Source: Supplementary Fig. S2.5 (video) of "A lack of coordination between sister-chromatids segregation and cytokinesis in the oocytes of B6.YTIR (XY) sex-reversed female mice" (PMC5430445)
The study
The authors work with B6.Y-TIR mice, in which XY animals can develop ovaries and become infertile females. They compare mature oocytes from XY females with those from XX littermates, obtained by superovulation or matured in culture, to study the second meiotic division.

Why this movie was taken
It is one of five time-lapse examples (S2.1-S2.5) of single oocytes after parthenogenetic activation, that is, activation without sperm. This one is from an XY female. Metaphase II oocytes that had already extruded the first polar body were put in calcium-free M16 medium with 10 mM strontium chloride and filmed at 37 °C with 5% CO2 on an inverted microscope. Single panel, greyscale transmitted light, no fluorescent marker in the frames shown; Hoechst DNA dye was added only after monitoring ended. No clock or scale bar is visible; frame interval and duration are not stated. It is not stated whether this oocyte was ovulated or matured in culture.

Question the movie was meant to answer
What does an oocyte from an XY female do after activation, and does it divide, and how?

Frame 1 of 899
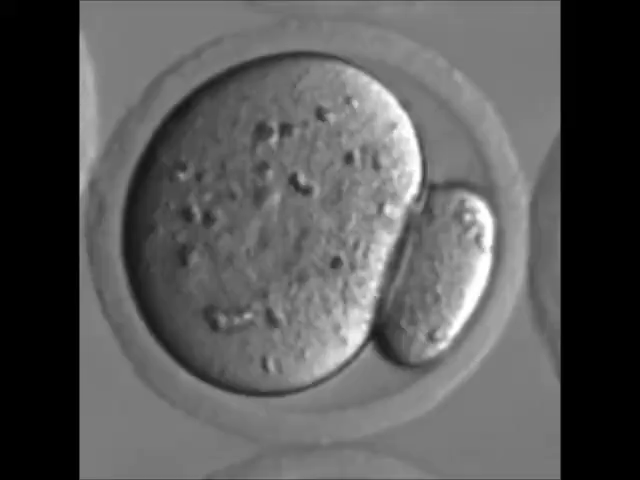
This egg sits in metaphase II arrest or only just past it, a single rounded cell inside its zona pellucida with the first polar body pressed against it in the perivitelline space. That polar body shows meiosis I divided the cell unequally, although it is rather large for a mouse, perhaps because the meiosis I spindle lay less close to the cortex.

In normal mouse eggs, Emi2 holds the APC/C in check, so cyclin B and securin persist and the chromosomes wait on a spindle anchored beneath an actin-rich cortex. Strontium substitutes for sperm by evoking calcium oscillations; CaMKII then promotes Emi2 destruction, the APC/C is released, and sister chromatids separate. Because the spindle is peripheral, cytokinesis normally pinches off a small second polar body and the egg keeps most of its cytoplasm. The experiment tests whether an XY female's egg can respond and complete this asymmetric division.

So far the egg has no cleavage furrow, second polar body or visible pronucleus. Its cytoplasm is granular with scattered inclusions, and its outline is smooth apart from the flattening against the polar body. The spindle cannot be identified without a DNA label, so its position remains unknown, and one frame cannot show whether calcium signalling has begun.

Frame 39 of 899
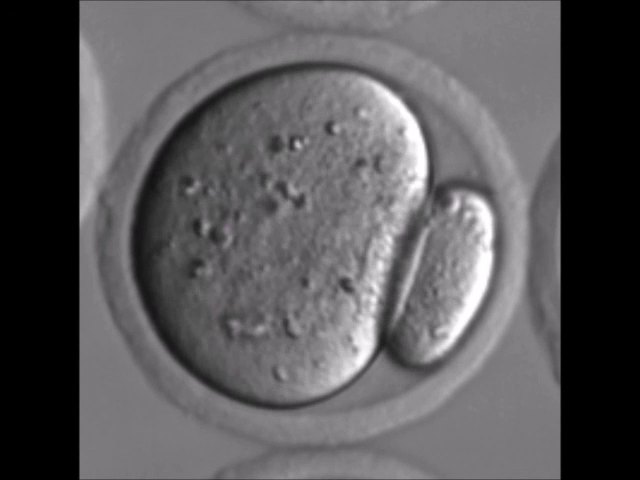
The egg is still undivided and shows no visible sign of leaving metaphase II. Its overall size and rounded form hold steady, and no furrow, cortical bulge or second polar body appears. Most inclusions keep their arrangement as the egg and zona shift together, with only small relative displacements, so there is no large-scale cytoplasmic flow or strong contraction.

The clearest difference is at the first polar body, where the egg's flattened face becomes slightly concave and the boundary more distinct. A small change in cortical tension or in how the two cells press together could do this, but so could slight rotation or refocusing, so I would not call it the start of cytokinesis.

A quiet surface does not mean failed activation. In normal mouse eggs, strontium-evoked calcium rises and the resulting cyclin B and securin destruction precede visible shape change, commonly by tens of minutes. Such signalling may be under way here, but these frames cannot show it.

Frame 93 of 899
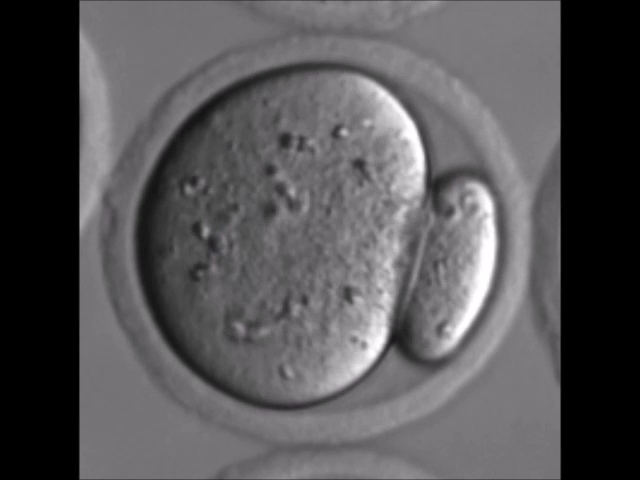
The egg remains one undivided cell, with no sustained furrow, cortical bulge or second polar body to show exit from metaphase II. The change is modest: the first polar body gradually swings more upright against it, and the egg's face beneath fills out, so the concavity noted earlier becomes shallower. That argues against an early furrow, which would be expected to deepen. The two soft cells are probably resettling against each other inside the zona, though slight rolling of the whole egg could contribute.

Inside, organelles or vesicles are shifting individually: a few inclusions in the half nearer the polar body change spacing, while the elongated cluster opposite keeps its form. Slow local cytoplasmic movement or a small rotation fits better than a coherent stream. In normal mouse eggs, cortical actin drives streaming and calcium rises can provoke actomyosin-driven cytoplasmic movements, but this weak drift cannot be assigned to either. Whether strontium has triggered cyclin B destruction remains unseen.

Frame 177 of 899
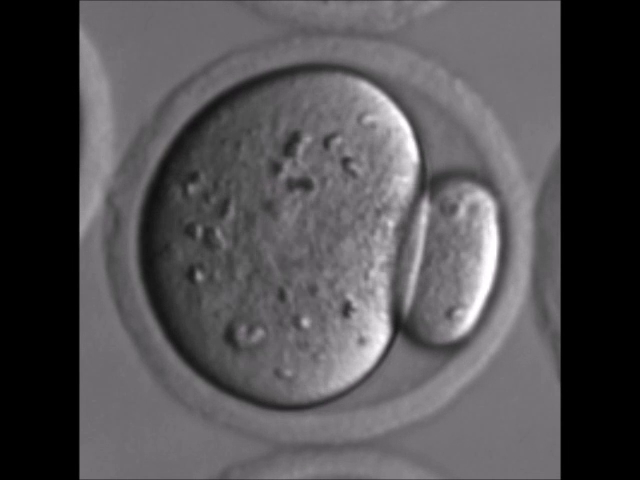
The egg is still a single cell, with no furrow, cortical protrusion or second polar body to mark anaphase II or cytokinesis. The first polar body continues turning upright and looks shorter and plumper, while the egg's face against it settles into a smooth, broad hollow without progressive ingression. Two soft cells readjusting their contact explains this better than a contractile ring, although the polar body may look shorter partly because it is tilting.

The cytoplasm shows the more interesting change: after drifting little for most of the interval, inclusions shift more noticeably near its end. Those in the half beside the polar body's upper end regroup, and the elongated cluster opposite, which has been gathering gradually, is now compact. They do not share one direction, so whole-egg rotation alone is a poor explanation, though a change of focal plane could contribute. Actin-driven cytoplasmic movement is probably involved; whether strontium-evoked calcium signalling strengthened it remains a guess, and meiotic resumption is still unproven.

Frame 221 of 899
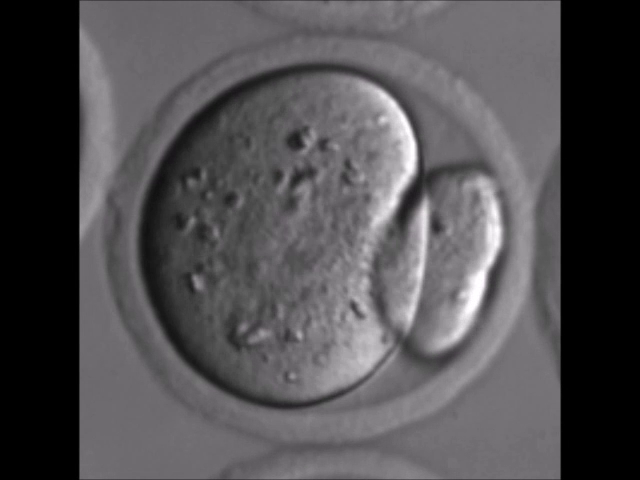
The egg and its first polar body now become mechanically active, the first convincing sign of a response, probably through cortical actomyosin. The egg's face beside the polar body first fills out until its hollow is almost gone. The polar body then rides over the egg's edge: its own rim appears across the egg, while the egg's margin runs on through it in an unbroken curve. The lens-shaped zone that widens between these two lines is therefore best read as the two cells overlapping, rather than an early furrow or a cytoplasmic protrusion. By the end the egg also dips sharply at the upper end of the zone, where the two cells press together.

The polar body changes too: an inclusion moves toward the egg side, then its outer surface becomes indented. Passive resettling could account for the sliding, but does not easily explain this dent. The polar body is large and may also be contracting or starting to divide, but one dent does not prove cytokinesis.

Exit from metaphase II is now plausible. Chromosome separation remains unseen, and no second polar body has clearly separated.

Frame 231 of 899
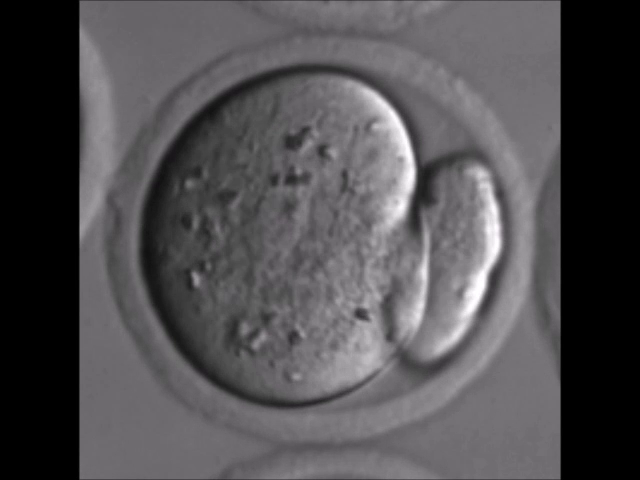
The egg partly relaxes beside the polar body, so the indentation there looks like a reversible cortical deformation rather than a committed cytokinetic furrow. The notch becomes shallower, the egg's shoulder rounds outward and the lens-shaped zone of overlap narrows, its inner boundary fading at the upper end. That is what a polar body sliding or tilting partly off the egg would do, and it again argues against an early furrow.

The polar body lengthens slightly toward its upper end and its inclusion moves up to the contact with the egg. The dent in its outer surface looks a little softer but has not gone, so whether the polar body is starting to pinch remains open.

A fall in actomyosin tension could drive both changes, but this is a single step and may be only a momentary easing. Inside the egg, inclusions shift modestly and the cytoplasm looks coarser and streaked, perhaps from streaming. The egg remains undivided, and meiotic exit remains plausible but unproven.

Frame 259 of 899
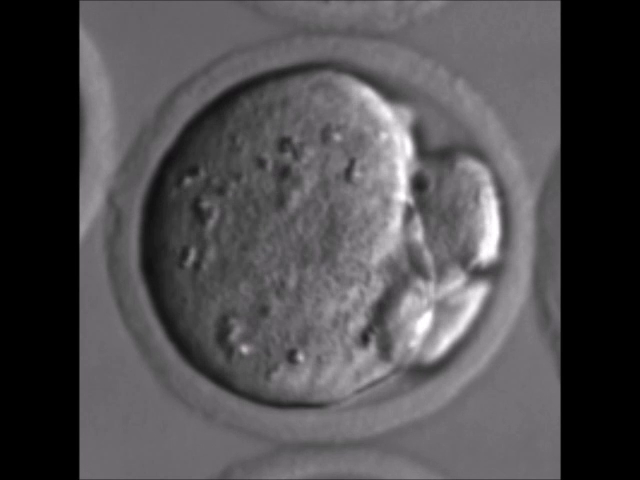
The first polar body is now furrowing as if to divide, and it does so before the egg's own surface becomes irregular. The dent in its outer face deepens into a cleft that comes to run most of the way toward the egg, leaving two main lobes with a narrow wedge between them. Its size may have left it enough cytoplasm and spindle machinery to respond to strontium alongside the egg, but fragmentation is still possible, because neither chromosomes nor complete separation can be seen.

The zone where the polar body overlaps the egg widens again and then splits along with it, into a folded upper strip and an oval lower part. The outline of that oval continues across the egg's margin into the lower lobe outside, so it is most likely the part of the polar body's lower lobe lying over or under the egg, rather than an egg lobe or a second polar body.

The egg's hollow deepens, its shoulder then flattens, and last of all small protrusions appear on the shoulder. Local actomyosin contraction, with cytoplasm pushed into blebs, would explain them. The near-shared timing strengthens the case for meiotic exit, but the egg has not visibly completed a division.

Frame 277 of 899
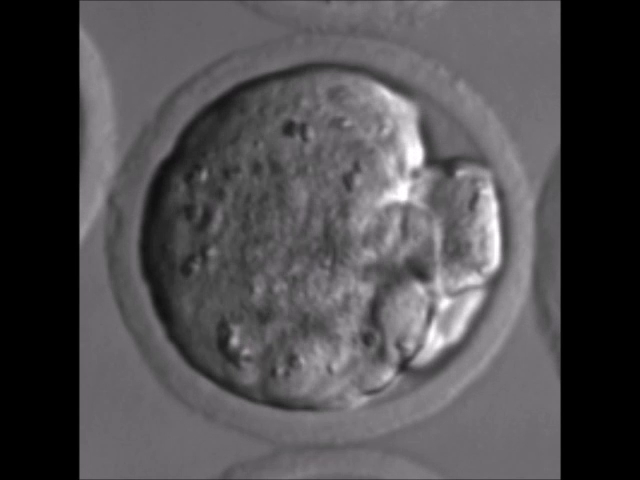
The egg's contraction is spreading from the polar body contact to much of its cortex, and the surface there is being drawn into lobes. Facing the polar body, the folded zone first narrows; then a rounded egg lobe swells there, above the oval that is probably the polar body's overlapping lower lobe. Shallow dents meanwhile appear on the egg's far side, and a small lobe forms at its lower edge. The cytoplasm also looks coarser as its inclusions shift.

Strong actomyosin tension pushing cytoplasm into weaker cortex would explain this. In normal activated mouse eggs the cortex deforms more locally, as a protruding cap and a one-sided furrow over the anaphase spindle (PMC3179692). Deformation over so much of the surface is therefore unusual: it suits a spindle that is not held at one place on the cortex, but early fragmentation would look similar.

The first polar body's cleft now reaches the egg contact as a thin, tight boundary, its two lobes pressed together. This favours division, though without visible chromosomes fragmentation remains possible. The egg itself has not visibly divided.

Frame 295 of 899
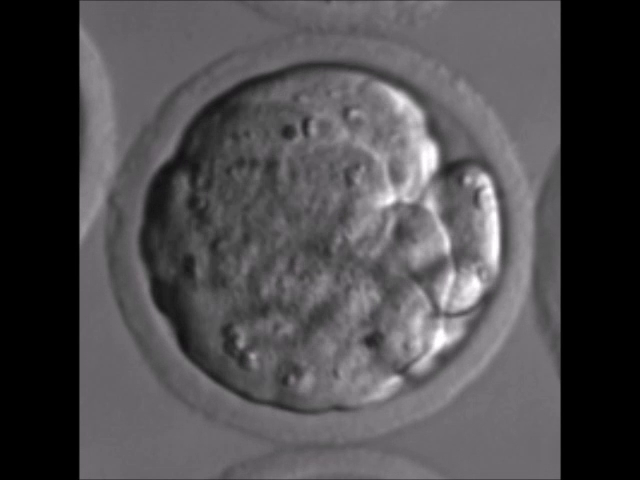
The egg's contraction intensifies and begins to carve the whole cell, not just the side facing the polar body. Two dents on its far side deepen into notches, leaving a broad bulge between them, while the shoulder beside the polar body swells outward. A curved boundary appears inside that shoulder, first faint and then sharp, running inward from the cleft at the polar body contact. It probably marks a fold or furrow of plasma membrane pulled in by actomyosin.

This could be the start of an unusually deep division of the egg, with the upper notch as its opposite end, but the boundary does not visibly cross the cell, and overlapping lobes remain possible. The small lobe at the egg's lower edge flattens, so it was a transient bulge.

In the first polar body the upper lobe rounds, and the boundary between the two lobes stays distinct. The wedge of lower lobe that shows outside the egg shrinks as the egg's edge swells outward beside it, while the oval part overlapping the egg remains. The lower lobe is therefore probably being covered rather than lost. Full separation of the two lobes remains unproven.

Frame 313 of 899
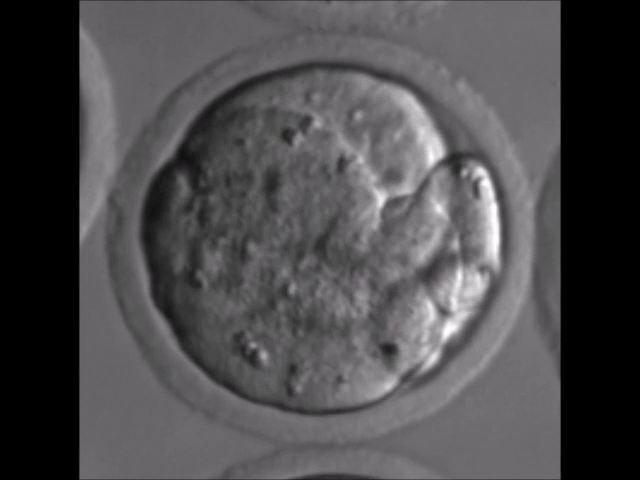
The egg is probably organising its scattered contractions into one deep furrow that sets off a large shoulder lobe. The shoulder changes most: its small outer bulge and inner fold smooth into a single rounded lobe. The boundary behind it straightens and runs obliquely inward from the cleft at the polar body contact, and a fainter arc continues beyond it toward the upper notch on the far side. Meanwhile the lower edge smooths and the lower far-side notch becomes shallower, as if contractility is easing there while actomyosin concentrates along one plane.

This strengthens the case for a division yielding a lobe far larger than a normal second polar body, possibly because the spindle lies deep. Overlapping lobes remain possible, as the boundary is not sharp across the egg.

The rounded egg lobe below the cleft lengthens toward the polar body's upper end and overlaps it, so it looks like a deformable bulge rather than a separated polar body. The polar body's lower lobe still shows below it, now lying mostly across the egg's edge; whether the two lobes have separated remains unproven.

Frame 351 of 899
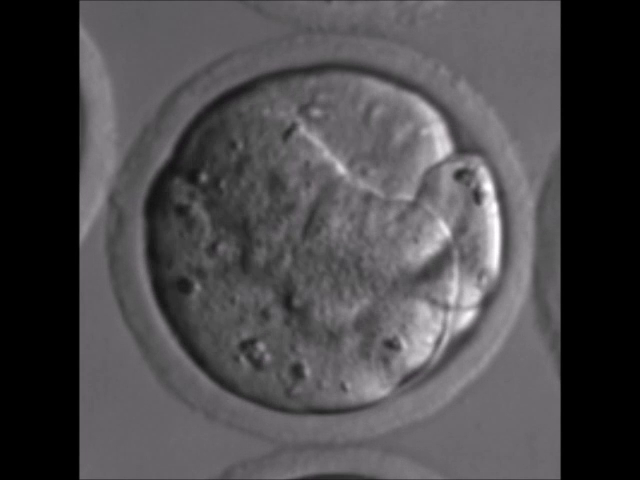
The egg now looks as if it is dividing into two unequal cells, with a shoulder daughter far larger than a normal second polar body. The boundary behind the shoulder sharpens into one continuous, gently bent line from deep inside to the first polar body, while the small cleft there closes and the two sides press flush. Actomyosin probably drew the membrane inward along this plane, and easing tension then let the surfaces flatten together. The line still fades before the opposite margin, so completed cytokinesis is unproven.

The rounded egg lobe below the cleft loses its inner outline and blends into the main egg body, which suggests it was a transient bulge. The lower far side also smooths, though the upper notch persists, so the scattered contractions are easing for now.

A deep or displaced spindle could place the furrow here, but chromosome separation remains unseen. Little of the first polar body's lower lobe now shows outside the egg; most of it overlaps the egg, and the boundary between the two lobes crosses the egg's edge.

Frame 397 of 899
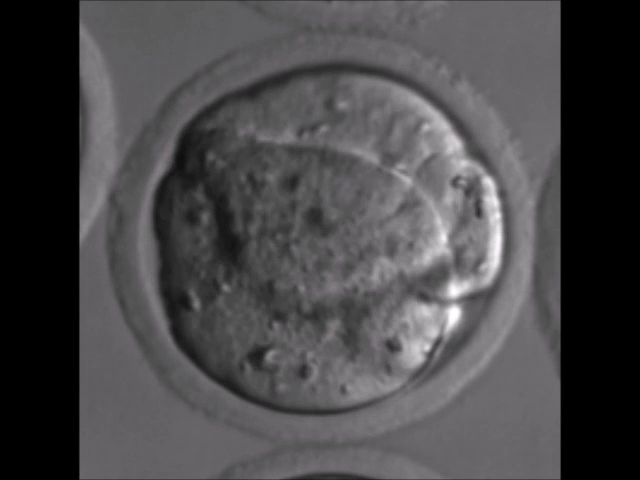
The egg's contractions strengthen again, and the plane of its division is still moving. The boundary behind the shoulder swings and bows outward, becoming a smooth arc that runs on down the polar body contact. The central cytoplasm now domes beneath it, and only a long, thin cap of the shoulder shows above. A shadowed groove also strengthens around the dome's far and lower sides. It may be where cortical actomyosin is drawing the surface in, or it may be the shoulder's own lower edge seen through the rest of the egg. In that case the dome is where two large domains overlap, and the shoulder is bigger than its cap.

A completed division plane would be expected to hold its position, so this looks like a furrow still moving, although tilting of the lobes could contribute. Late on, the far side pulls away from the zona and becomes scalloped, which shows contraction there too.

None of these domains has clearly separated. The first polar body's lower lobe still lies across the egg's edge, with only a small wedge of it showing outside.

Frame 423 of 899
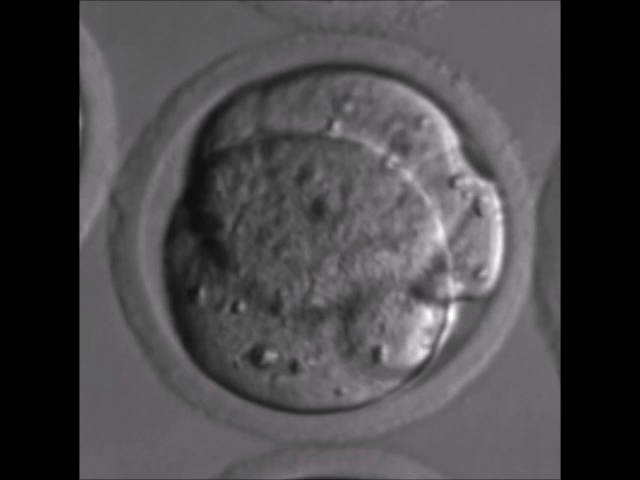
The egg is moving toward a deep, unequal division. The furrow that had faded short of the far margin now appears to run the whole way, from the upper notch there to the first polar body contact, making the shoulder look like a large daughter.

The extension comes first. The far side then draws farther from the zona, its scallops smooth and the central domain rounds up against the shoulder, bowing their boundary. Actomyosin probably closed the furrow and then kept tightening the cortex on either side. Cleavage is still unproven, since a deep fold could look the same in one focal plane.

The groove below and beside the central domain persists but is broad and blurred. It fits the overlapping edge of the shoulder daughter, though a third domain remains possible. The notch between shoulder and polar body deepens, and an oblique line crosses the polar body, perhaps overlap or a new fold. Chromosome separation is still unseen.

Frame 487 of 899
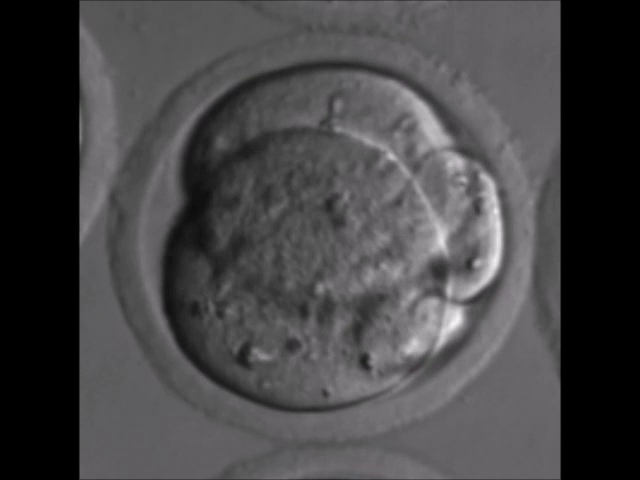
The egg is probably settling into two unequal daughter cells after a deep cleavage. The boundary behind the shoulder bends slightly but holds its course, unlike the swinging furrow seen earlier. On the far side the margin keeps drawing away from the zona, and its scallops are replaced by one smooth cleft. This cleft sits lower than the earlier notch, below the end of the boundary, where the shadowed groove meets the egg's edge. The two convex surfaces then begin to round out on either side of it. That arrangement is what two overlapping daughters would show, each with its own margin running past the other, although a deep fold still cannot be excluded. Actomyosin contraction probably drew in the cleft, after which more even cortical tension rounded the surfaces.

The groove around the central domain becomes more diffuse, so a third large cell looks less likely.

The first polar body also rounds up. Its upper outline spreads across the shoulder and becomes more complete, while the oblique line inside it fades, suggesting overlap or a temporary fold. The wedge at its lower contact shrinks and a small curved outline appears below, probably the rim of its lower lobe. Neither nuclei nor chromosome separation is visible.

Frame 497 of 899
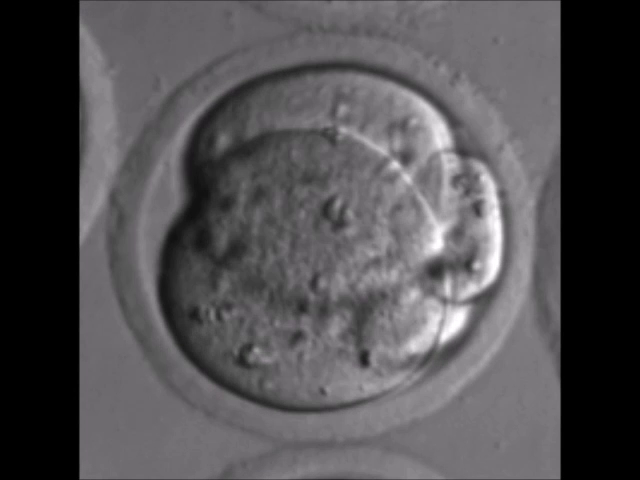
The egg still looks divided into two unequal cells, and the case for a real cleavage is a little stronger. The change is modest. The shoulder daughter's margin can now be followed beneath the overlapping polar body as a curved line that converges on the lower end of the division boundary. That gives the shoulder a more nearly closed outline, as expected of a separate cell rather than a fold. The boundary holds its course while the main cell's far flank bulges slightly and the shoulder draws in above it, opening the notch a little. Residual cortical tension is probably still rounding both cells.

The line inside the polar body is better explained by this overlap than by a new furrow. The small curved outline below it becomes harder to see. The illumination rises here, so the crisper look of inclusions and membranes need not mean that anything has condensed or formed. No clear pronucleus has formed, and the chromosomes' fate is still unknown.

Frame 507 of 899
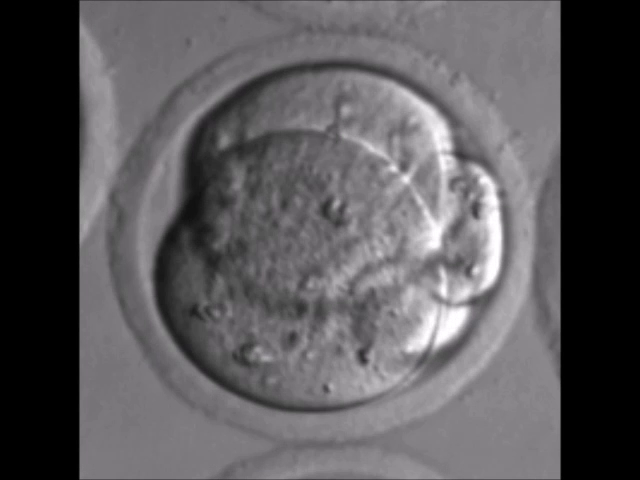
The egg keeps its unequal two-cell form, with no sign of a second cleavage. The boundary with the shoulder daughter holds its position. Part-way along, it forms a slight corner where the edge of the overlapping polar body now reaches it, so two nearly straight segments meet there. Three pressed surfaces pulling on one another could do this, but lines crossing at different depths could look the same.

Inside the main cell, a shadowed arc extends inward from the polar body contact, and the dark wedge there thins into a streak leading to it. This is probably the edge of an overlapping neighbour, either the shoulder daughter's lower margin or the polar body's lower lobe, made easier to see by a further rise in illumination. A shallow new fold is possible, but the arc does not cross the cell. The far flank bulges slightly as the shoulder flattens above it, as expected while cortical tension evens out. No pronucleus is clear.

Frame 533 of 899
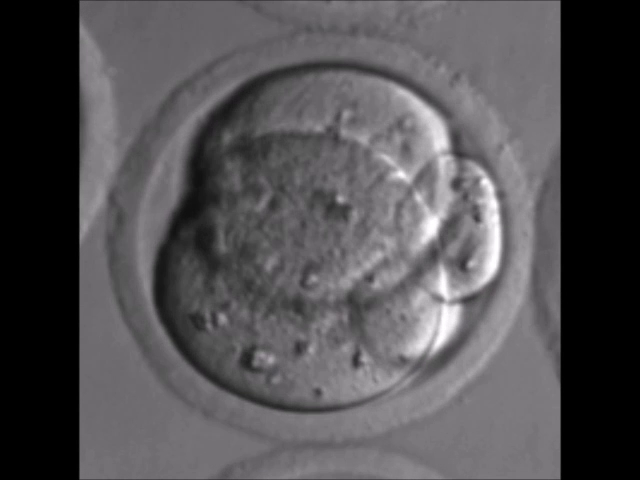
The polar body's lower lobe probably comes back into clear view, as a smaller rounded domain below the polar body contact. The dark wedge there lengthens into a straight band running inward, and beneath it the domain's inner side emerges. By the end a smooth curve nearly closes around it, overlapping the main cell and bulging past its edge. Rounding under cortical tension would explain this shape.

The domain lies where the lower lobe was left when the polar body cleaved, and a body with an outer edge at the same place has been there ever since, partly hidden by overlap with the egg. It is therefore more likely that lobe than a new cell. A second polar body or a fragment pinched from the main cell is not excluded, but no budding of either kind is seen. The straight band probably marks where this lobe meets the shoulder daughter's lower edge.

The boundary with the shoulder daughter and the cleft on the far side both persist, so the egg still looks like two daughters beside a divided polar body. No pronucleus is clear.

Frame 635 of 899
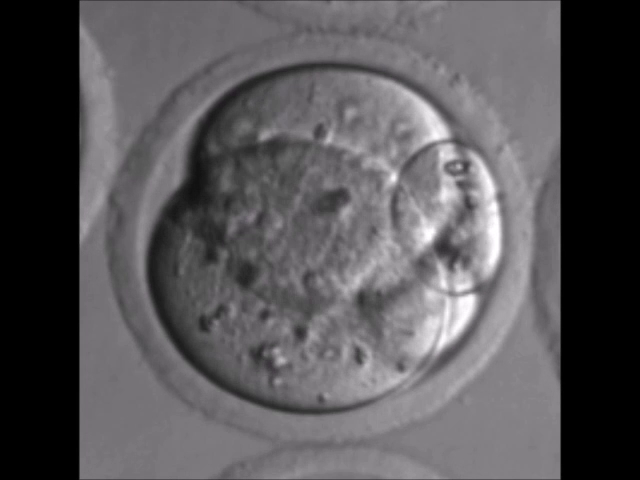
The egg now looks more like two large daughters settling against each other than a main cell with a small shoulder. The far flank bulges outward below the cleft and the notch opens into a sharper angle between two smoothly convex surfaces. Even cortical tension after cytokinesis would explain this. The darker central domain is probably where the daughters overlap: its upper edge fits the lower cell's margin, and its shadowed lower edge fits the upper cell's. Read that way, the upper daughter has roughly three quarters of the lower one's projected area. The division is thus unequal but nothing like the budding of a small polar body, as a deep central spindle might produce.

The first polar body's upper lobe also rounds up, spreading over both daughters with a nearly complete outline. The inner curve of the lower lobe fades, but its outer bulge persists. A dark oval patch becomes compact in the overlap, probably clustered organelles; no clear pronucleus is visible, and chromosome separation is unknown.

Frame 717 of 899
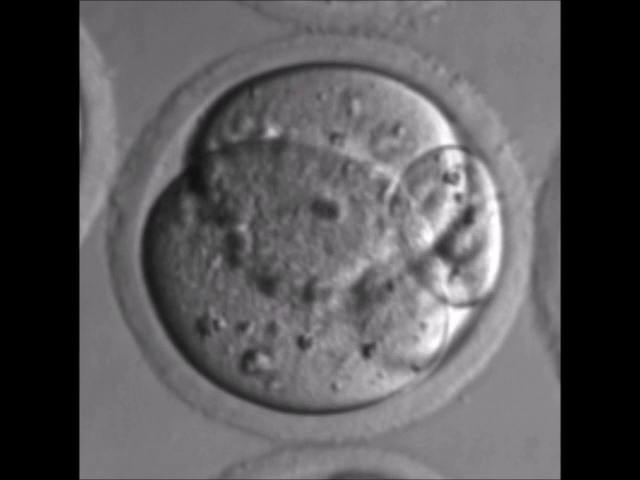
The two large daughters keep their form after cleavage, which supports a lasting division rather than another temporary fold. The notch on the far side persists while the lower daughter's flank bulges gradually toward the zona, and the boundary with the upper daughter holds its course. The overlap region becomes narrower as its shadowed lower edge shifts upward, with dark inclusions now gathered along it. The cells are probably resettling under cortical tension and losing some overlap, although a shift in focus could contribute.

Their cytoplasm remains active. The dark patch in the overlap stretches into two clumps, then becomes compact again, which fits mobile organelles better than a nucleus. A ring near the far notch appears briefly and fades, and a rounded feature in the upper daughter is too indistinct to call a pronucleus.

The first polar body's upper lobe slips downward, and its inner edge draws back slightly. The bulge below it, probably the lower lobe, persists unchanged. Chromosome separation remains unseen.

